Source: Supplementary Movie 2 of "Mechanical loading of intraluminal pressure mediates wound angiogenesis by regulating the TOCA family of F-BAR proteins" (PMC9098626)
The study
The authors wound the skin of living, anaesthetised adult zebrafish, or cut single vessels in larvae, and film how blood vessels are repaired. They also use human endothelial cells in a microfluidic chip. They ask how mechanical forces from blood flow affect the behaviour of endothelial cells, the cells that line vessels, during repair.

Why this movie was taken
It is part of the basic description of vessel repair in wounded adult skin. The fish is Tg(kdrl:EGFP), with no drug treatment or mutation described; EGFP marks endothelial cells, shown here in white on black. A few scales were removed and the flank was wounded with fine forceps. Single panel of confocal z-projections, one every 6 h from 0.7 to 96.7 h after injury; the printed clock (hr:min:sec:msec) runs from 0 to 96 h. Scale bar 50 µm. Some skin vessels in adult fish carry no circulating red blood cells. The frames shown have no marks for flow direction, arteries, veins or the wound edge.

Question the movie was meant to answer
How do the cut vessels in the wounded skin change over the four days after injury, and do they all behave alike?

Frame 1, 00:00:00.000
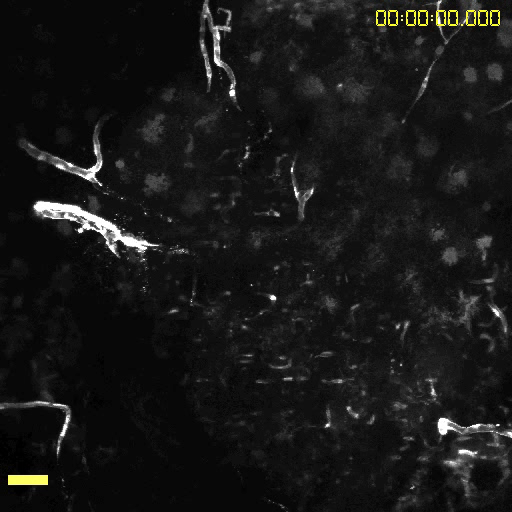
The dermal vessels of this adult fish are tubes of thin endothelial cells, marked by kdrl:EGFP, which normally carry blood or plasma through the skin beneath the scales and feel two forces: shear along their surface and pressure that stretches the wall. Cutting a tube stops through-flow, so one stump still faces incoming pressure while the other is cut off from its supply. The experiment asks whether the stumps' endothelial cells all respond alike by sprouting, migrating and reconnecting.

At this first time point, 0.7 h after injury, the network is broken and repair has not visibly begun. Severed vessels end abruptly around a central area that has lost most of its continuous vessels, and a short forked piece there appears isolated. Lines of EGFP-positive specks extend beyond two stumps on one flank, probably remnants of torn endothelium along the former vessel paths. One of these stumps is wide and very bright with a ragged end, while others are slender and tapered; a stump on the opposite side has a rounded, bright tip, perhaps recoiled or sealed. Short dim segments in the wound may be deeper muscle capillaries. Flow direction cannot be read from these shapes, and a still frame cannot distinguish early sprouts from torn wall.

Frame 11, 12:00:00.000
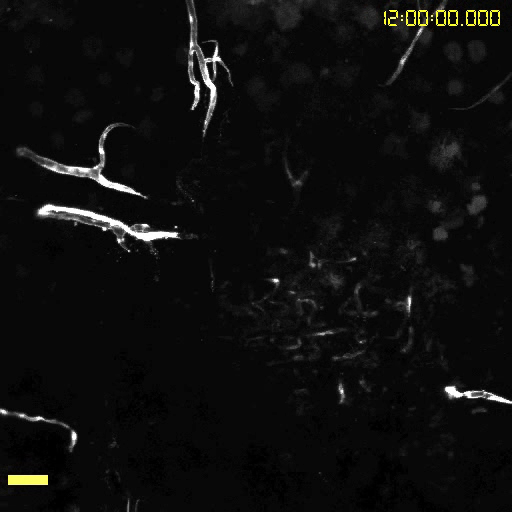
The severed vessels have begun to repair, but unequally. In the branched vessel beside the very bright stump, endothelial cells push the short cut spur out into a tapered process, roughly 15 to 70 µm long measured from its branch point, with more of the gain in the second six hours. That suits cells migrating and elongating from the existing wall, though division cannot be excluded. The same vessel's longer, curved spur gains only about 10 µm by 12 h, but its end has become a fine process bending toward the neighbouring vessel pair. The bright stump gains only a little and becomes smoother. A fine process also appears on a small side branch of the pair; the pair's main ends show no clear net growth, since the tissue has shifted.

The opposite stump stays blunt and bright-tipped, and the bent vessel's cut arm shortens. Perhaps local pressure or flow holds some stumps back, but neither is visible here. Most torn-wall specks near the bright stump disappear, probably cleared by phagocytes. The isolated fork dims, perhaps degenerating, though imaging depth may contribute. No cut ends have reconnected.

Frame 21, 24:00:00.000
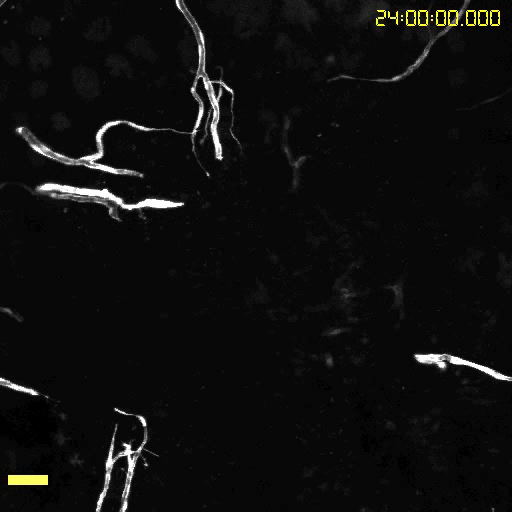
Two cut vessels now appear to make the first reconnection. Endothelial cells in the branched vessel's curved spur send a hair-thin process across most of the gap by 18 h. By 24 h it touches the thinner stump of the neighbouring pair, which has extended its own fine processes. The spur behind the tip thickens, probably as cells follow the leader. In other vessels, such contacts form junctions first and open a lumen later; no lumen is resolvable here, and a projection could hide a depth gap.

Repair stays unequal, even within one tree: the spur roughly doubles in length, while its sister arm, the pair's thick stump, the bright stump and the opposite stump barely lengthen. Pressure stretching their walls may restrain them, but flow remains unseen. Another slender vessel and the tail-like pair newly in view also sprout. Opposite margins draw closer, suggesting wound contraction. The isolated fork persists, weakening my degeneration reading.

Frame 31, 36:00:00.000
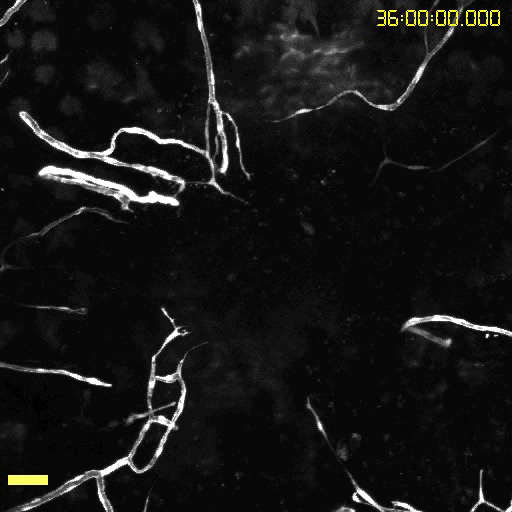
The first bridge is maturing into a vessel while repair spreads to more cut ends. Endothelial cells fill in the hair-thin thread between the curved spur and the pair's thin stump, giving it nearly the calibre of the spur by 36 h. That suits cells migrating along the bridge and probably forming a lumen, though flow is unseen. The sister arm sends out a faint taper by 30 h; by 36 h its forked end sends a thread to the thin stump and a short limb toward the bright stump. This weakens my idea that pressure restrained this arm, unless the new bridge relieved it.

The bright stump, the pair's thick stump and the opposite stump still do not advance; the last has only a dim branch folding backward. Elsewhere the tail-like pair lengthens and cross-links into a ladder, and slender vessels sprout toward the wound. The isolated fork is gone by 36 h, which revives degeneration as an explanation, though it may have left the imaged depth.

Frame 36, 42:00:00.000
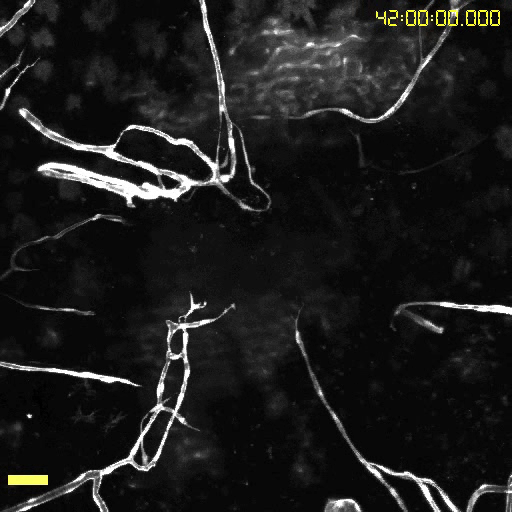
The cut ends at this margin are being linked into one network, and the stumps that failed to grow are joined mainly by sprouts from their neighbours. The sister arm's thread to the thin stump thickens into a tube-like bridge, and its limb merges with the bright stump, with a second fine strut between them. The pair's thick stump bends in and appears to join the same junction. Its side sprout meets the process leaving that junction, closing a loop. A non-advancing stump can therefore still be repaired, which fits pressurised stumps being reached by unpressurised ones, though flow is unseen and projection could mimic contact.

The thin stump's shaft looks finer, perhaps pruning as flow reroutes. Across the wound, the slender vessel elongates by tens of micrometres, and the ladder gains a cross-link and a longer sprout toward it. The opposite stump still has not advanced, despite a tiny faint hook at its bend.

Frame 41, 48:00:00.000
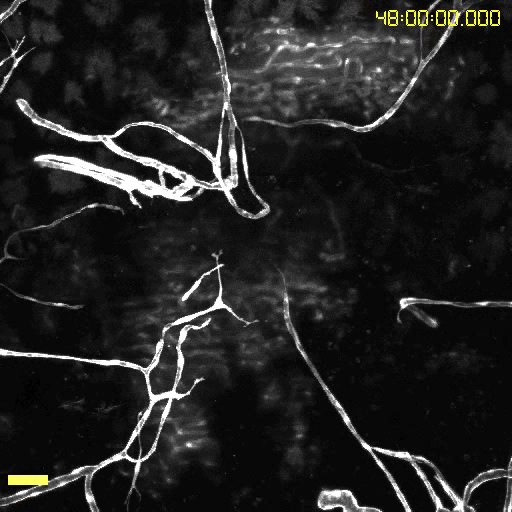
The wound-spanning sprouts are advancing and remodelling together. Across the wound from the first repaired network, the straight vessel, the same one whose bent arm had first shortened, now appears fused to the ladder's near rail, which bends to meet it. Above this junction the ladder's two upper rungs are gone and its rails have separated, so early links are being dismantled, perhaps because they carried little flow. The near rail instead leads a long sprout that splits into fine processes, while the other rail ends bluntly. A short segment beside the sprout may be the earlier forked tip, now detached. Lower down, a thicker rung forms.

The leading sprout roughly halves its distance to the opposite network, and the slender vessel gains about 40 µm, consistent with tip-led migration.

In the first network, the wound-facing loop and the thin stump's shaft thicken, which argues against pruning of that shaft so far; its lumen may be expanding, though flow is unseen. The opposite stump still does not advance beyond its small hook.

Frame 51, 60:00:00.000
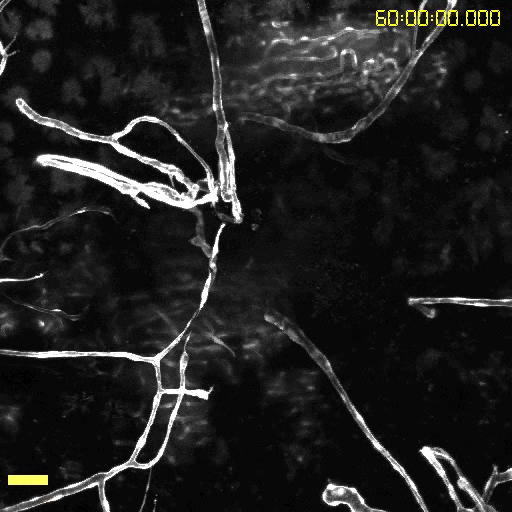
The two repaired networks are now bridging the wound, while surplus links and sprouts are pruned. By 54 h the ladder's leading sprout has shed its side processes and become a thicker, single tube, and the first network's loop puts out a star-shaped tip toward it. By 60 h the sprout lies almost against the loop, and a wide, dim limb from the bright stump's junction appears to meet it partway. The likely result is a new through-path, though overlap in depth or a narrow gap remains possible and flow is unseen.

An established tube is lost as well. The thin stump's shaft, thick at 48 h, is gone by 54 h, leaving only faint spikes where it met the curved spur. In zebrafish embryos, a new connection can change local flow and precede detachment of an older branch (PMC3795766), which may apply here. The pair's thick stump ends in a rounded tip again by 60 h, so its link may be lost or hidden.

The ladder's other rail extends by 54 h, then loses about 70 µm. The forked end of its lower rung detaches by 54 h and is gone from there by 60 h. The slender vessel loses tens of micrometres, leaving a blunter, wider end, and separates from its neighbouring branches, which now form a hairpin. Cells probably withdraw or die where links fail to carry flow, but rising pressure could also blunt and widen that tip. The opposite stump still does not advance, and its hook is gone or reduced.

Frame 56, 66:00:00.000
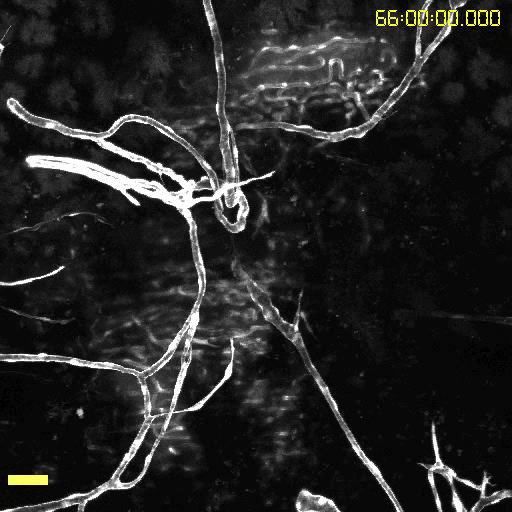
The wound-spanning connection is now settled: the two networks share one tube, and the alternative link has been abandoned. The dim limb from the bright stump's junction and the ladder's leading sprout have become continuous, with bright walls flanking a darker core, which suggests a lumen, though flow is unseen. The sprout's tip beyond their meeting point, which had lain against the loop, is gone, probably because its cells withdrew or were drawn into the joined tube. The curved spur also widens.

Retreat proves reversible. The ladder's other rail regrows roughly 50 µm and now lies against this tube, either joined to it or only overlapping it in projection. The slender vessel likewise gains tens of micrometres, with a faint tip pointing at the loop and a spiky side branch. The lower rung's stub regrows as a long sprout, another emerges from the first network's junction, and the hairpin bristles with processes. Exploration therefore continues during pruning.

The rounded stump near the slender vessel remains blunt, while the straight stump on the far flank, the opposite stump of earlier notes, fades, perhaps out of depth.

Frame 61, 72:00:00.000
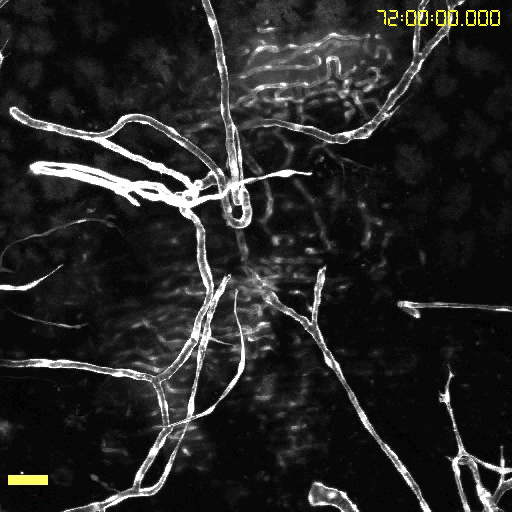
The repaired network is settling while its endothelial cells keep seeking further connections. The slender vessel now appears to reach the first network's loop through a dim, deeper limb where there was only a faint tip, probably a second wound-spanning link, though overlap in depth could mimic contact. Its baggy distal part narrows, perhaps because a new outlet relieves pressure, but flow is unseen. Its spiky side branch lengthens by about 25 µm and shows paired walls, suggesting that a lumen follows close behind the tip.

The ladder's other rail now runs past the main tube to a free end roughly 50 µm beyond their earlier contact, so the two only overlapped there or their join was brief. The lower-rung sprout gains about 60 µm, the first junction's sprout about 40 µm, and one hairpin process roughly doubles while neighbouring spikes shrink, consistent with one tip prevailing.

The straight stump on the far flank reappears sharply, so its fading was an imaging-depth effect; it bears a small hook but, like the rounded stump, shows no clear advance.

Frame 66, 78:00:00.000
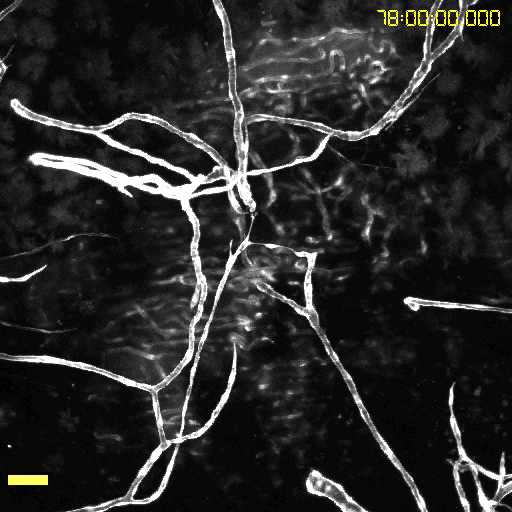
Exploring sprouts are now being converted into links. Endothelial cells of the ladder's other rail advance about 50 µm to a point from which a hair-thin thread reaches the first network's loop and a second fine process, about 80 µm long, meets the slender vessel's side branch. The first junction's sprout also reaches the wider vessel arching in on the side away from the bright stump, and that arching vessel itself now appears to touch the pair's vessel. These probably began as tip-to-tip contacts; the threads show no lumen, and overlap in depth remains possible.

Meanwhile, the loop's bend dwindles to a strand. The dim limb toward the slender vessel persists, broad beside the loop but narrower at its far end, so that second link is still unproven. The lower-rung sprout retreats roughly 50 µm while its base thickens, and the hairpin's process shortens.

The main tube narrows by about a fifth, as do the straight vessel and the curved spur, while the pair's shaft keeps its calibre. That suggests local constriction or a fall in pressure in some vessels, though flow is unseen. The rounded and straight stumps still do not advance.

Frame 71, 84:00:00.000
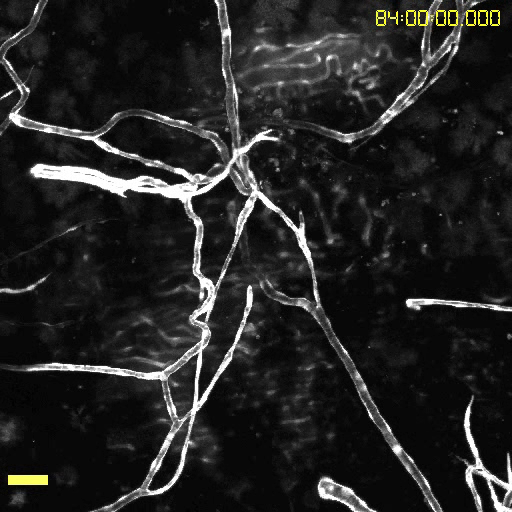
The endothelial cells are consolidating the previous interval's contacts. The hair-thin threads joining the first network's loop, the ladder's other rail and the slender vessel's side branch have become tube-like bridges. The three now meet at the loop, as if the threads shortened and drew the junction inward while cells moved along them. The slender vessel's shaft widens from about 7 to 11 µm, suggesting that new outlets carry fluid, though flow is unseen. The older, deep limb between the loop and the slender vessel is dimmer but still traceable.

The first junction's sprout has lost its contact with the arching vessel and ends in a forked tip about 65 µm short. The arching limb dims nearby, through damage, regression or greater depth.

The main tube buckles into kinks as its ends come roughly 15 µm closer with little change in its length, which suits wound contraction outpacing vessel shortening. The lower-rung sprout regains about 35 µm, so its retreat was temporary. The loop's bend again shows paired walls, so its dwindling was not pruning. The rounded and straight stumps still do not advance.

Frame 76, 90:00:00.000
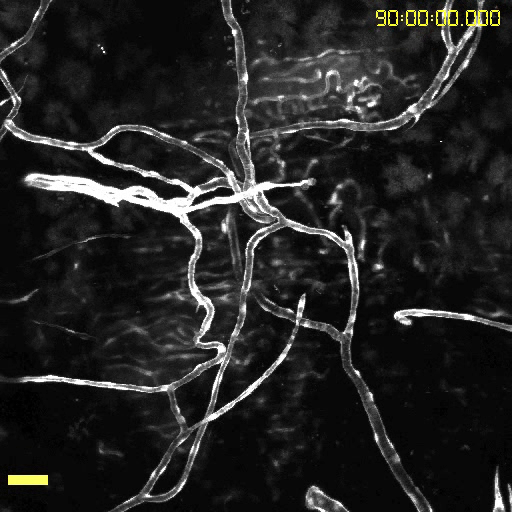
The endothelial cells are turning the two newest bridges into open-looking vessels. The ladder's other rail and the slender vessel's side branch now reach the loop as wider, more even tubes; the rail's narrowest stretch roughly doubles in width, and both show paired walls around a darker core. Lumen expansion, probably with cells spreading along the wall, would explain this and could let flow pass, though flow is unseen. The deep limb running from beneath the loop toward the slender vessel now shows paired walls too, so it is probably a tube rather than a failed link, although its ends are not resolved. The main tube's upper kink eases, but the tube folds into a hairpin near its lower end; its path lengthens by roughly 25 µm while its ends come no farther apart, so it holds more slack, not less.

Exploration continues: the first junction's sprout loses its fork and gains about 30 µm behind one tip, while the lower-rung sprout gains a similar amount and crosses the dim limb, which may be overlap rather than fusion.

The arching limb is sharp again, so its dimming was probably depth, not regression; it again appears to meet the pair's vessel. The straight stump curls back at its end and, like the rounded stump, still does not advance.

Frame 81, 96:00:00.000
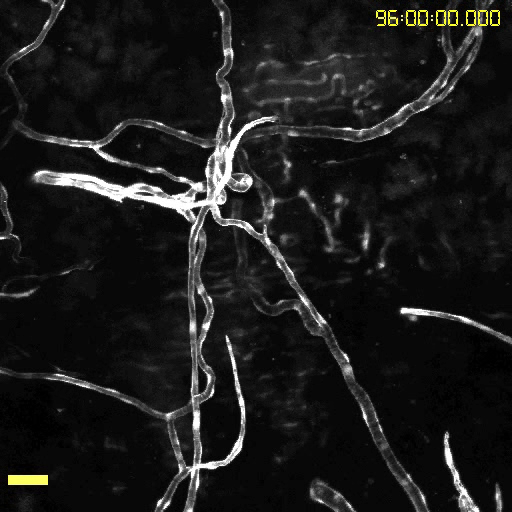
The bridged network appears to be pulled taut and gathered into a compact hub, with little further net sprouting. The ladder's other rail straightens, the slender vessel loses its bow, and their meeting point at the loop shifts roughly 80 µm toward the bright stump. The loop crumples into coils, while the pair's shaft above it kinks. Tissue tension or contraction could do this without endothelial growth, though remounting may contribute. The main tube's ends move roughly 35 µm apart, so contraction is not uniform.

The lower-rung sprout swings aside with little length change, confirming that its crossing of the dim limb was overlap. The first junction's sprout bends to lie almost against the arching vessel, perhaps renewing that contact. The slender vessel's spike now meets a dim limb leading back to the hub, a possible deeper link.

The straight stump loses its curl and, like the rounded stump, has still not advanced by 96 h. The cut vessels thus behave unequally; pressure restraint could explain this, but flow was never visible.

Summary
Cut dermal vessels are rebuilt by their kdrl:EGFP-marked endothelial cells, which extend processes, meet other vessels, thicken the links and discard some of them. At 0 h the stumps end abruptly around a gap. By 12 h some have tapered sprouts, and by 24 h a hair-thin process appears to make the first bridge. It is tube-like by 36 h. Further links at 42–48 h join one margin into a network, even incorporating stumps that had barely lengthened. The thin stump's shaft, which took part in that first bridge, is pruned by 54 h. Sprouts from the opposite side approach by 60 h, and a wound-spanning tube with paired walls is present by 66 h. Two more thread-like bridges at 78 h become tubes by 84–90 h, and a dimmer, deeper limb, first seen at 72 h, shows paired walls by 90 h. Meanwhile rungs disappear and some tips retreat, several only temporarily. By 96 h the bridges converge on a crowded hub, but some ends remain unconnected. Migration and elongation probably drive growth; division, lumen continuity and flow were not visible.

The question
The movie answers the descriptive question clearly for several vessels: they do not behave alike. Some stumps sprout and bridge (24, 36, 66, 78–90 h), while the bright stump hardly lengthens before neighbours join it (36–42 h). The straight stump on the far flank never clearly advances (0, 36, 60, 78, 96 h), apart from a backward-folding side branch (30–42 h) that later shrinks; a rounded stump, seen later, also stays blunt (60–96 h).

It answers why only as a possibility. Incoming pressure stretching the wall could restrain the non-advancing, possibly upstream, stumps, but flow and pressure are not shown. Two outside observations fit. In the study's movie of one cut capillary with known flow, the downstream end is the one that crosses the gap by 48 h. In human endothelial cells on a chip, tip cells slow just after the lumen behind them expands (PMC12304211). Tissue shifts, six-hour intervals and depth overlap limit tracking and proof of some connections.

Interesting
First, vessels widen after sprouting. The slender vessel is thread-like at 36 h and baggy at its tip by 60 h; its shaft is about 7 µm wide at 72–78 h and 11 µm at 84 h, just after its side branch gains a bridge, and it is still broad at 96 h. Its cells may be responding to returning pressure or flow. The widening is clear, the cause uncertain. Intravascular tracer and simultaneous calibre measurements, before and after occluding a supplying vessel, would test this.

Second, retreat is often reversible: the slender vessel and the ladder's other rail withdraw by 60 h and regrow by 66 h, and the lower-rung sprout retreats by 78 h and regains length by 84 h. The thin stump's shaft, by contrast, thickens by 48 h and is gone by 54 h for good, so calibre alone does not predict survival. Endothelial tips may keep sampling until a link is stable. I am moderately confident, since tissue movement and depth contribute. Imaging every few minutes with nuclear and junction markers could separate withdrawal from displacement.

Third, connected vessels kink, straighten and gather into a hub (84–96 h). Uneven wound contraction may shape the network without endothelial growth. I am less sure, because remounting could deform the skin. Fixed tissue landmarks and contractility inhibition would test it.

